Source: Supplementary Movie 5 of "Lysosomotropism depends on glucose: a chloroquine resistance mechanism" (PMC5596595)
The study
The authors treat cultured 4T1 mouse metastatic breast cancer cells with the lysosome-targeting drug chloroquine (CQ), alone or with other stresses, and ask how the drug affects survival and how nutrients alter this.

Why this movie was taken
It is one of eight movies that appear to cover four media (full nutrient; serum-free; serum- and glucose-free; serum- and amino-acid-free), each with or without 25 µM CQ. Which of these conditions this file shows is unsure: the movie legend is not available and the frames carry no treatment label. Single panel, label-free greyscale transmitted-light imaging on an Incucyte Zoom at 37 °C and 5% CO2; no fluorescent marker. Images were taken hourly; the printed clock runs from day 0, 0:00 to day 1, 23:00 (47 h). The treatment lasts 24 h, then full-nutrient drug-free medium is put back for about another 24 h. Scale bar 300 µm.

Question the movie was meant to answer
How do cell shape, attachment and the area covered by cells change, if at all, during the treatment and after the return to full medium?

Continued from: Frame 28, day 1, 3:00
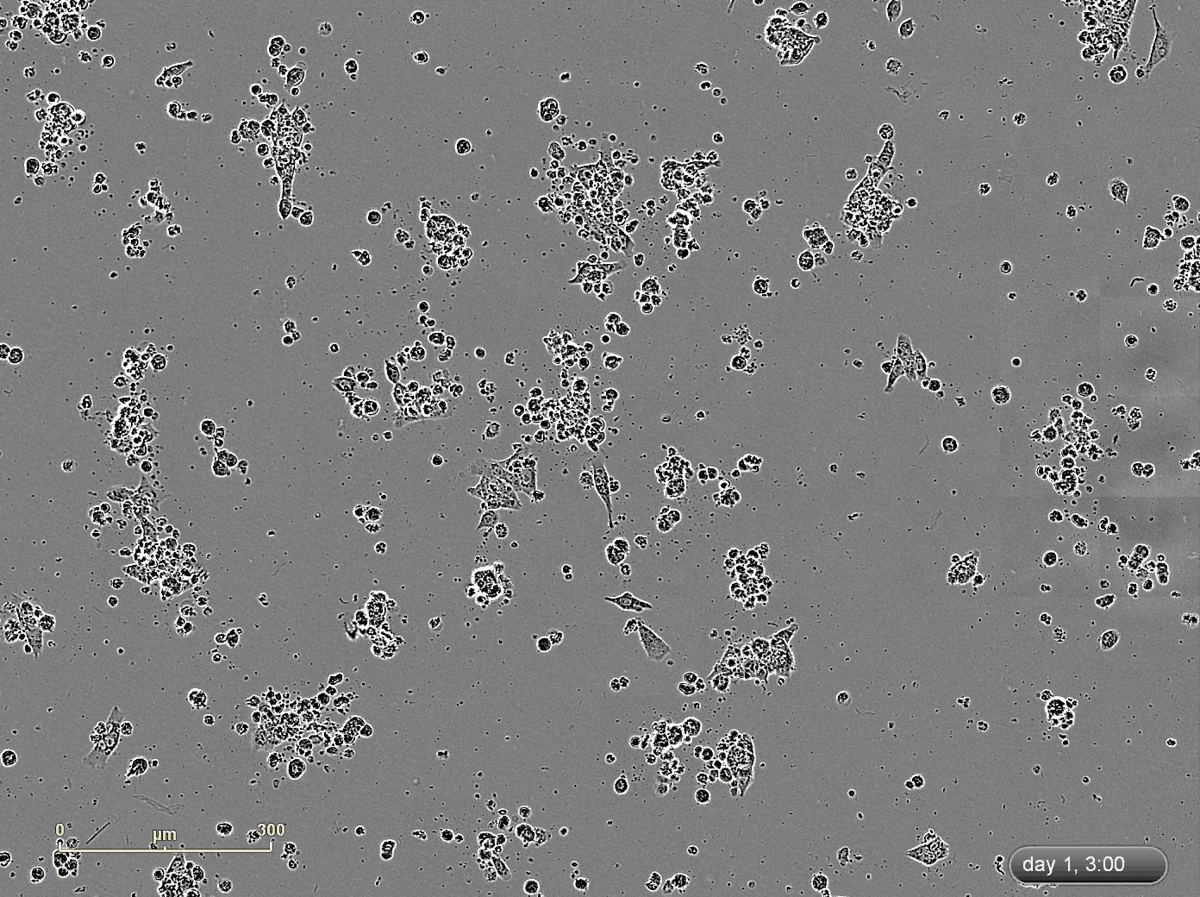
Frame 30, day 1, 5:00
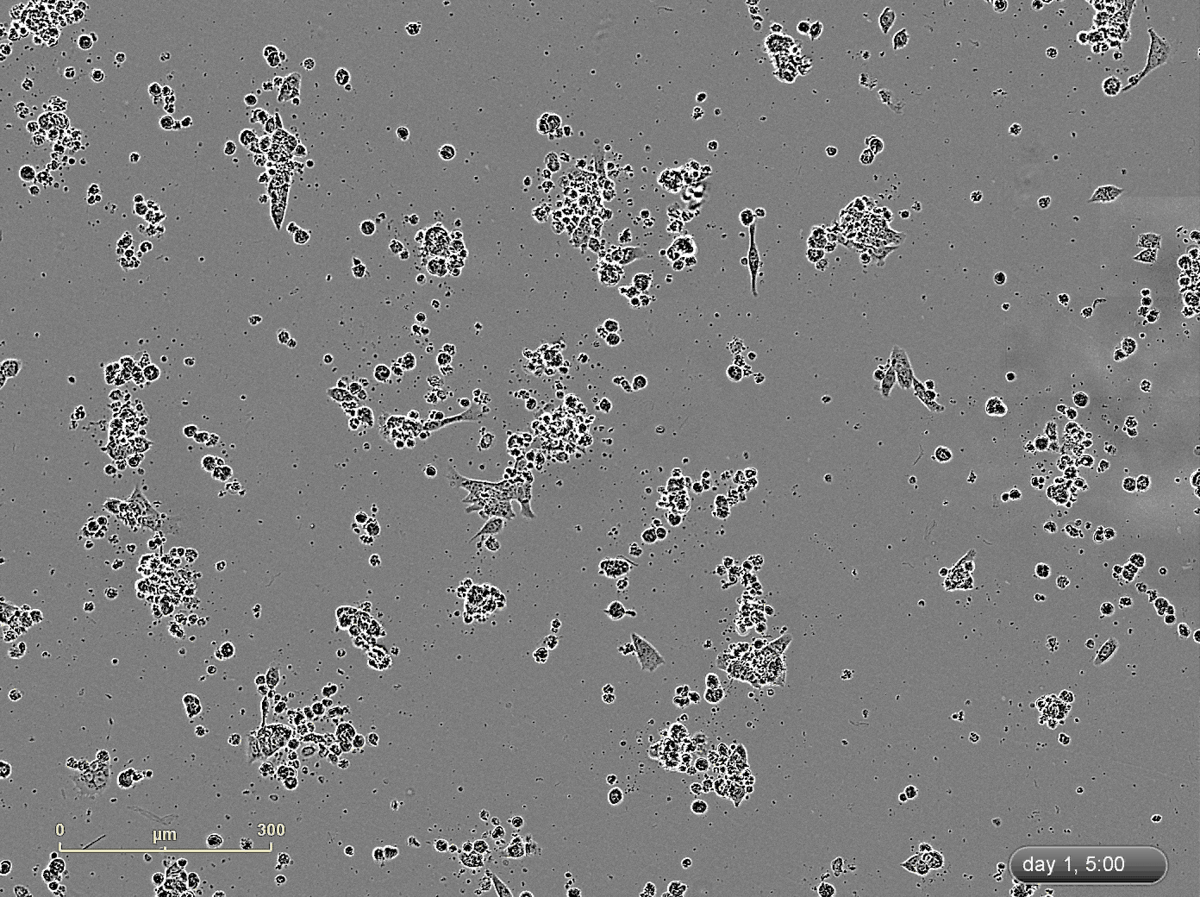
More cells now rebuild adhesions and move, although most clumps stay rounded or fragmented. Recovery is no longer confined to groups that stayed flat. Right of the upper central clumps, a round cell appears to turn angular by 4:00 and becomes a spindle about 100 µm long by 5:00, though a cell migrating in could look similar. A compact clump at lower right pushes out a pointed edge, the clump left of the central island sends a long process toward it, and the three-cell island to the right of centre fans apart into elongated cells. Such polarised extension needs ATP, actin assembly and fresh integrin contacts, so some rounding was probably reversible rather than death.

Losses continue: of the two elongated cells, the upper draws away toward the central clumps by 4:00 and is no longer distinguishable at 5:00, and the lower rounds up, leaving a short tail. Only the flat triangular cell just below them stays spread, so that regrowth forecast is nearly spent. The tail cell of the former triangular island also separates and is rounded by 5:00. Occupied area does not rise and no division is evident. This fits uneven recovery, but the stress remains unidentified.

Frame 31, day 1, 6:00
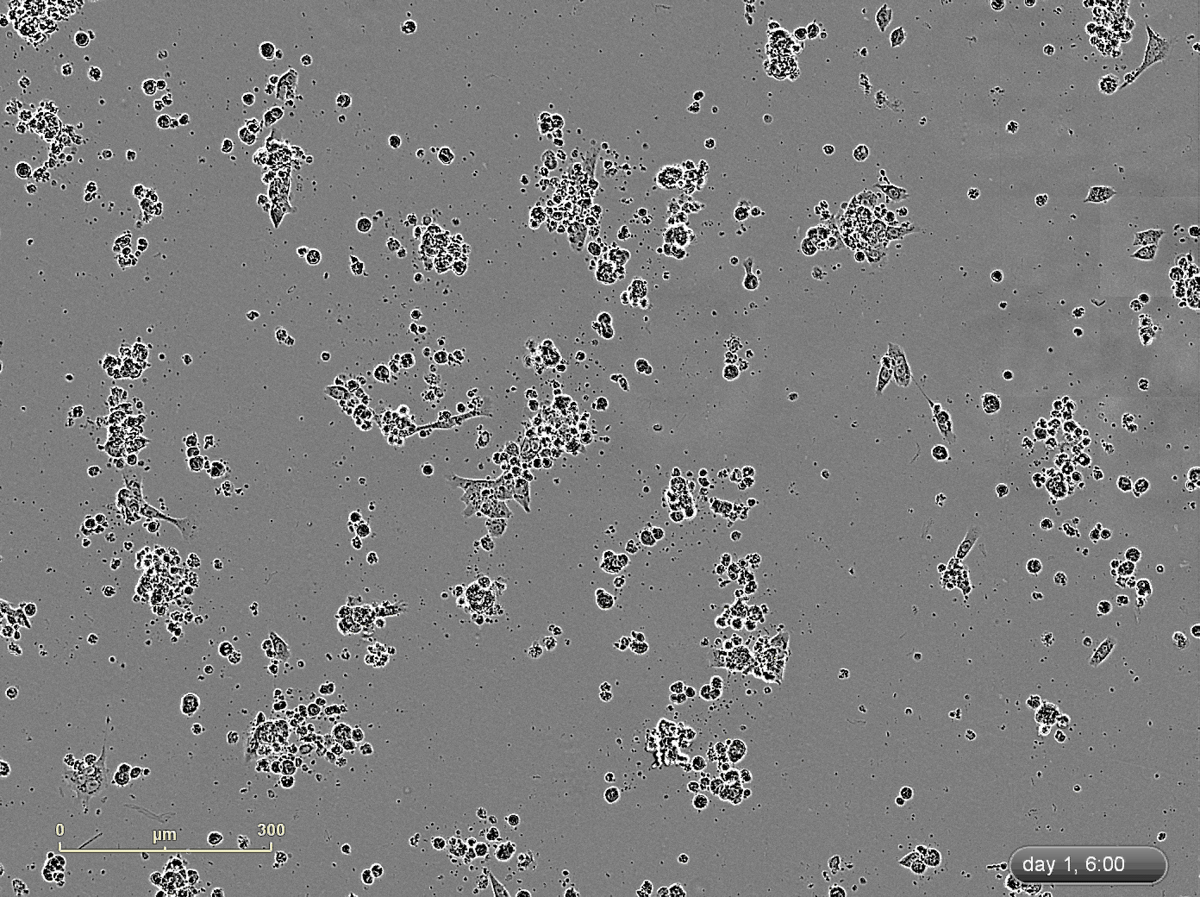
Survivors now crawl out of the clumps as individuals, so recovery looks more like dispersal and migration than regrowth of cohesive sheets. In the fanned island right of centre, the lowest cell pulls away, trailing a thin thread to the other two, which stay flat. Below it, the pointed edge of the lower-right clump becomes an elongated cell with a visible nucleus, while its neighbours remain beaded. The clump right of the upper centre puts out flattened, angular cells, and a left-hand clump extends a long process. Such movement requires actin turnover and new adhesions. It need not mean damaged junctions: sparsely plated 4T1 cells normally halve their E-cadherin and crawl in loose groups joined by thin membrane tethers (PMC5862898), which the trailing thread resembles.

Attachment remains fragile. The spindle that appeared by 5:00 has shortened to a round body with a tail, and the flat triangular cell no longer lies flat, leaving a rounded cluster in its place, so that regrowth forecast now fails entirely. Rounding could reflect renewed stress, tail retraction or mitosis, but no daughter pairs are evident. Most clumps remain beaded, and the condition stays unidentified.

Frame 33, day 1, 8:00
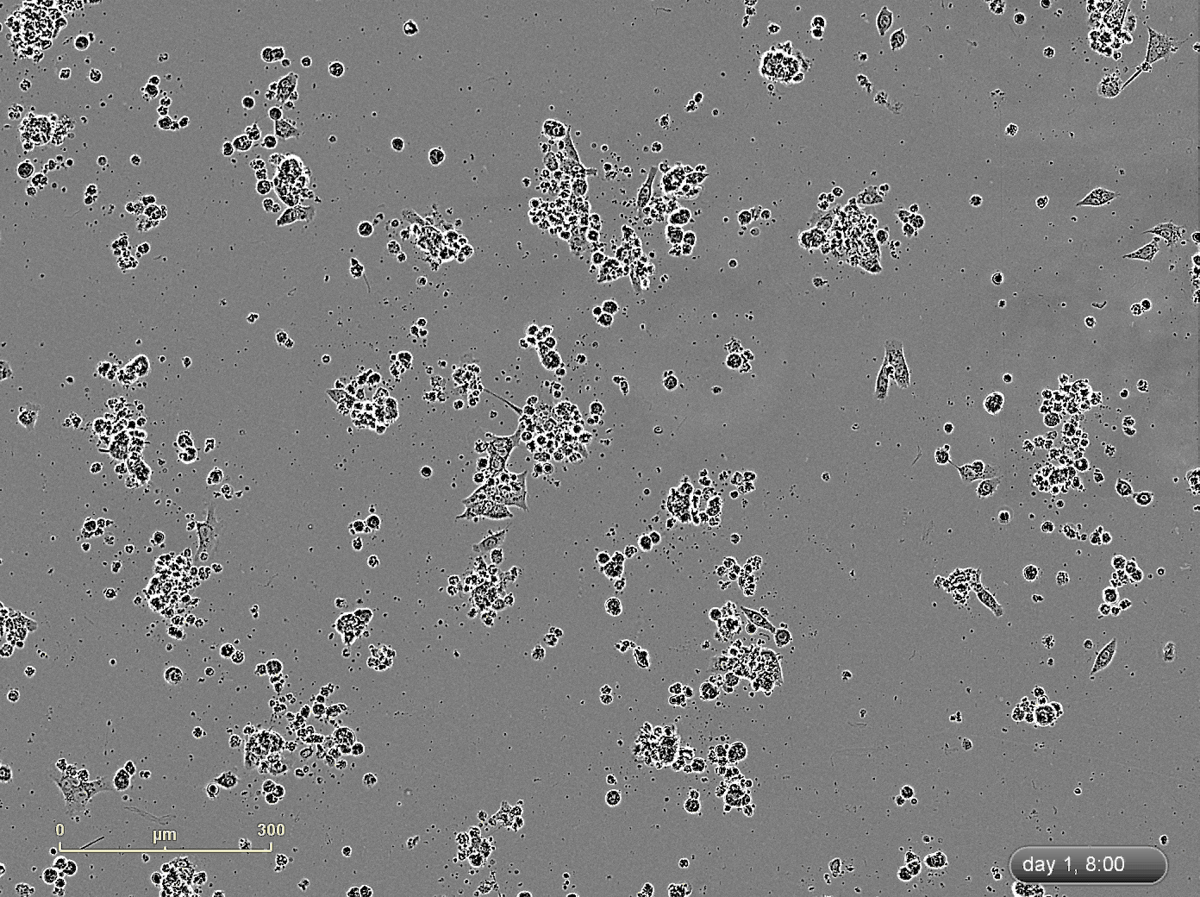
The surviving cells keep migrating and rebuilding adhesions, while most clumps stay beaded. The lowest cell of the fanned island breaks its thread, shortens by 7:00 beside a round cell farther down, then flattens again by 8:00. The elongated cell above the lower-right cluster comes free by 7:00 and probably joins this group, while another elongates from the cluster. Beneath the upper central clumps, a spindle appears near the tailed round cell's place at 7:00 and one lies next to the clump by 8:00. A single cell would have had to cover about 80 to 115 µm each hour, well above the 33 µm per hour reported for advancing 4T1 cells (PMC5862898), so these may be different cells, and why the tailed cell rounded stays open.

Cells also flatten along the upper central clump, and the lower-left central group broadens. Cycles of elongation, shortening and re-spreading imply restored actin and adhesion turnover, consistent with recovering ATP. Yet the cell with the long process left of the central island retracts into a compact clump by 7:00. Coverage gains remain modest, no division is clear, and the condition remains open.

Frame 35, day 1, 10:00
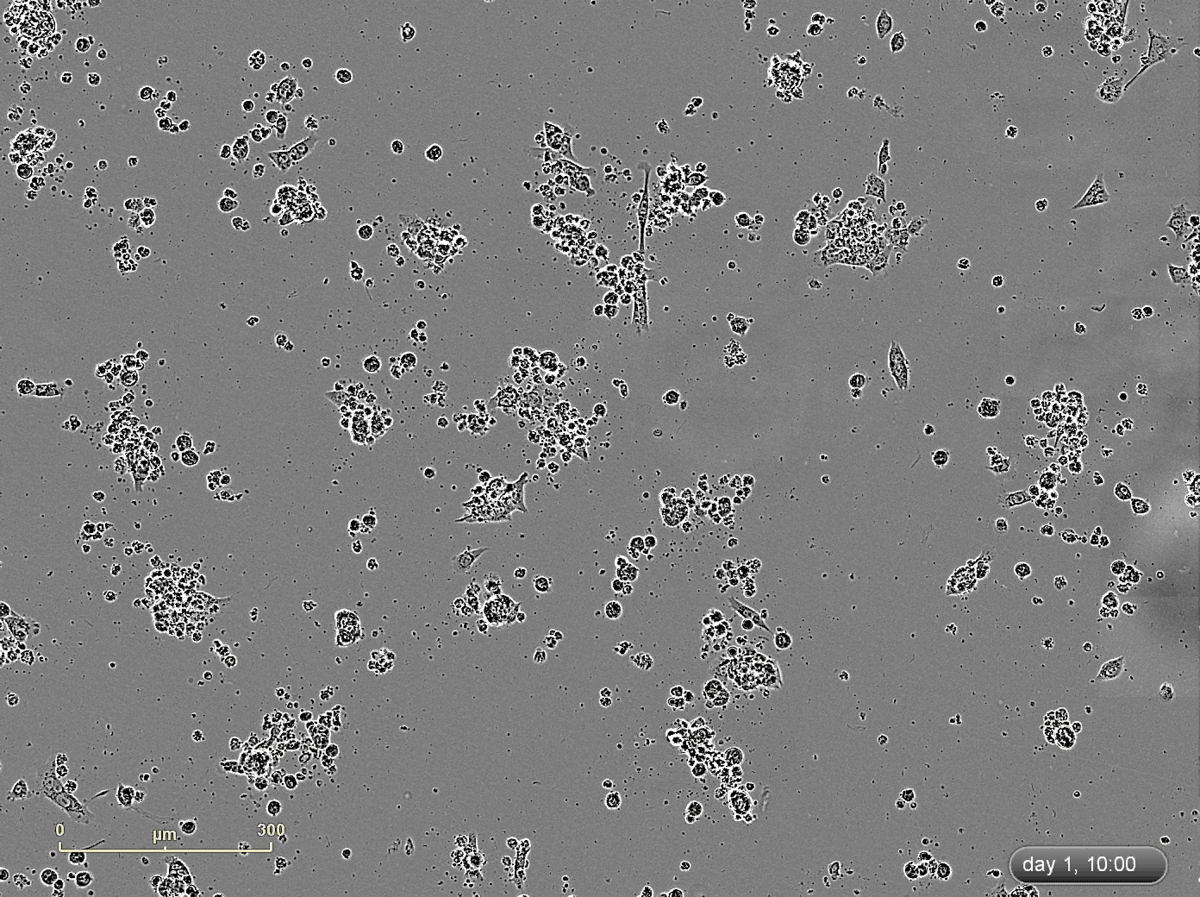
The surviving cells keep rebuilding adhesions and stretching, and more of them now leave or flatten at clump edges, so recovery remains dispersal by a minority. Beside the upper central clumps, the spindle extends thin processes up and down from 9:00 and spans over 100 µm by 10:00, which needs firm adhesion at both ends. The clump to its right gains flat margins and sends out an angular cell with a spindle beyond it.

Movement also reshuffles contacts. The flat part of the central island separates from its beaded partner by 9:00 but stays spread, so losing that neighbour is not detachment. The fanned island's lowest cell and its companion probably crawl into the clump beside them. Its upper pair lines up at 9:00, but only one spindle is clear at 10:00.

Two joined, teardrop-shaped cells at the right could be daughters, but no mother was followed. Most clumps remain beaded, occupied area changes little, and the condition stays unidentified.

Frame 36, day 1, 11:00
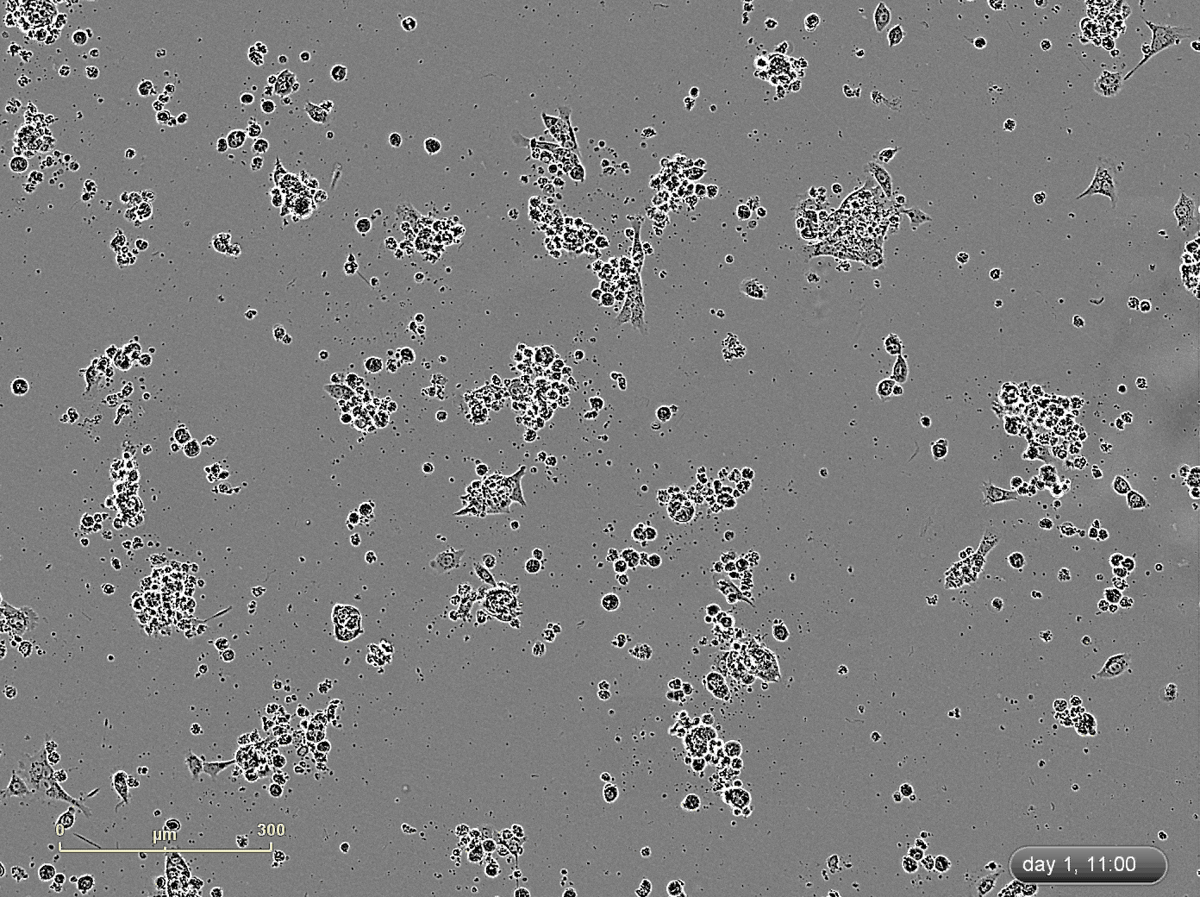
Traction by the surviving cells now shifts their rounded neighbours as well as themselves, while spreading still advances in a minority. The right-hand beaded clump gains two lumpy bodies that lay beside it at 10:00. The one clear spindle left from the fanned island shortens to a teardrop with a round cell at each end, the lower apparently the one that stood beside it. Motile cells probably drag in these loosely held bodies through surviving contacts, though drift could help. This makes clump growth a poor sign of proliferation.

Renewed adhesion is clearer at the edges. The cell beside the right-hand clump fans out a flat front, the lower-right clump extends a flattened cell, and angular cells appear by the lower-left clump and in the corner group. The long spindle by the upper central clumps withdraws its upper process and lies along the clump, fitting cyclic extension and retraction.

The joined teardrop pair is unchanged, so division remains unproven. Most clumps stay beaded, and the condition remains open.

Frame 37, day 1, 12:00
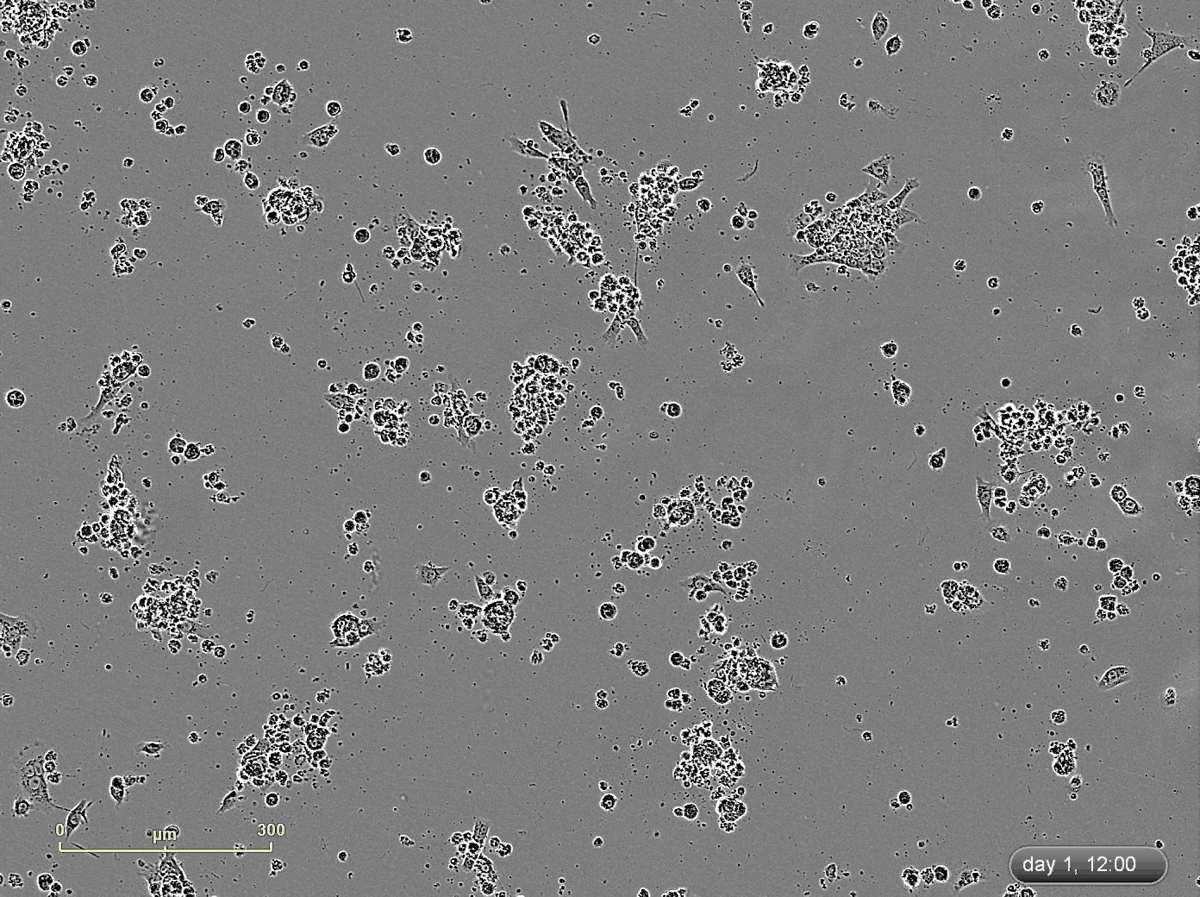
The surviving cells still alternate between spreading and contracting, so restored motility does not yet mean secure attachment. In the upper central clump, the angular cells fan out into several spindles pointing in different directions. To their right, an oval cell grows a tapering tail, and below the next clump flattened feet grip the plastic. The triangular cell farther right lengthens into a spindle, as expected if actin assembly and adhesions polarise it for migration.

Elsewhere contraction wins. The flat part of the central island, which stayed spread after losing its partner, draws into a compact clump; the lower-right clump withdraws its extended cell. The last clear spindle of the fanned island separates from its upper round neighbour and appears to merge with the lower into one lumpy body, so that group's survival is now doubtful. Two central beaded clumps also split, probably as weak contacts yield.

The teardrop pair stays joined. Net coverage changes little, and neither proliferation nor the treatment is established.

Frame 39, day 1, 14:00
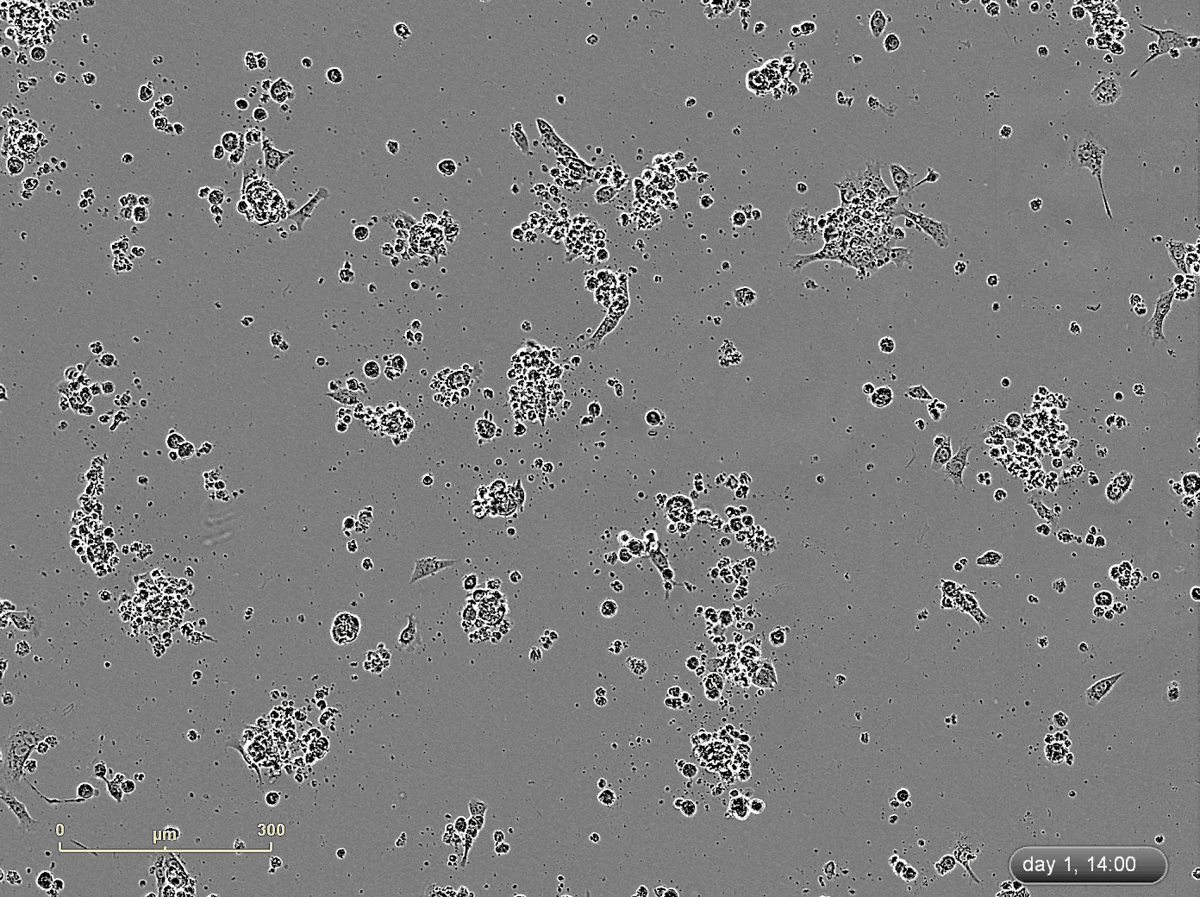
The survivors increasingly rebuild polarity and adhesion, and some rounded cells prove able to recover. Above the lower-right clump, a single round cell flattens into an angular one by 14:00, and the clump itself stretches into elongated cells. Beside the right-hand beaded clump, the fan-fronted cell migrates to a compact neighbour that flattens to meet it, so this pair of nucleated cells probably arose by contact, not division. Another cell there, tethered by a long process at 13:00, comes free by 14:00. Cells also leave clumps at upper left and left of centre, where a compact round mass remains.

The spindle farther right contracts toward its upper end and broadens there, trailing a thin tail, as expected when front adhesions outlast rear ones. Recovery is still unstable: the oval cell with the tapering tail rounds up, and several spindles in the upper central clump fold back in. Most clumps stay beaded; division and treatment remain unproven.

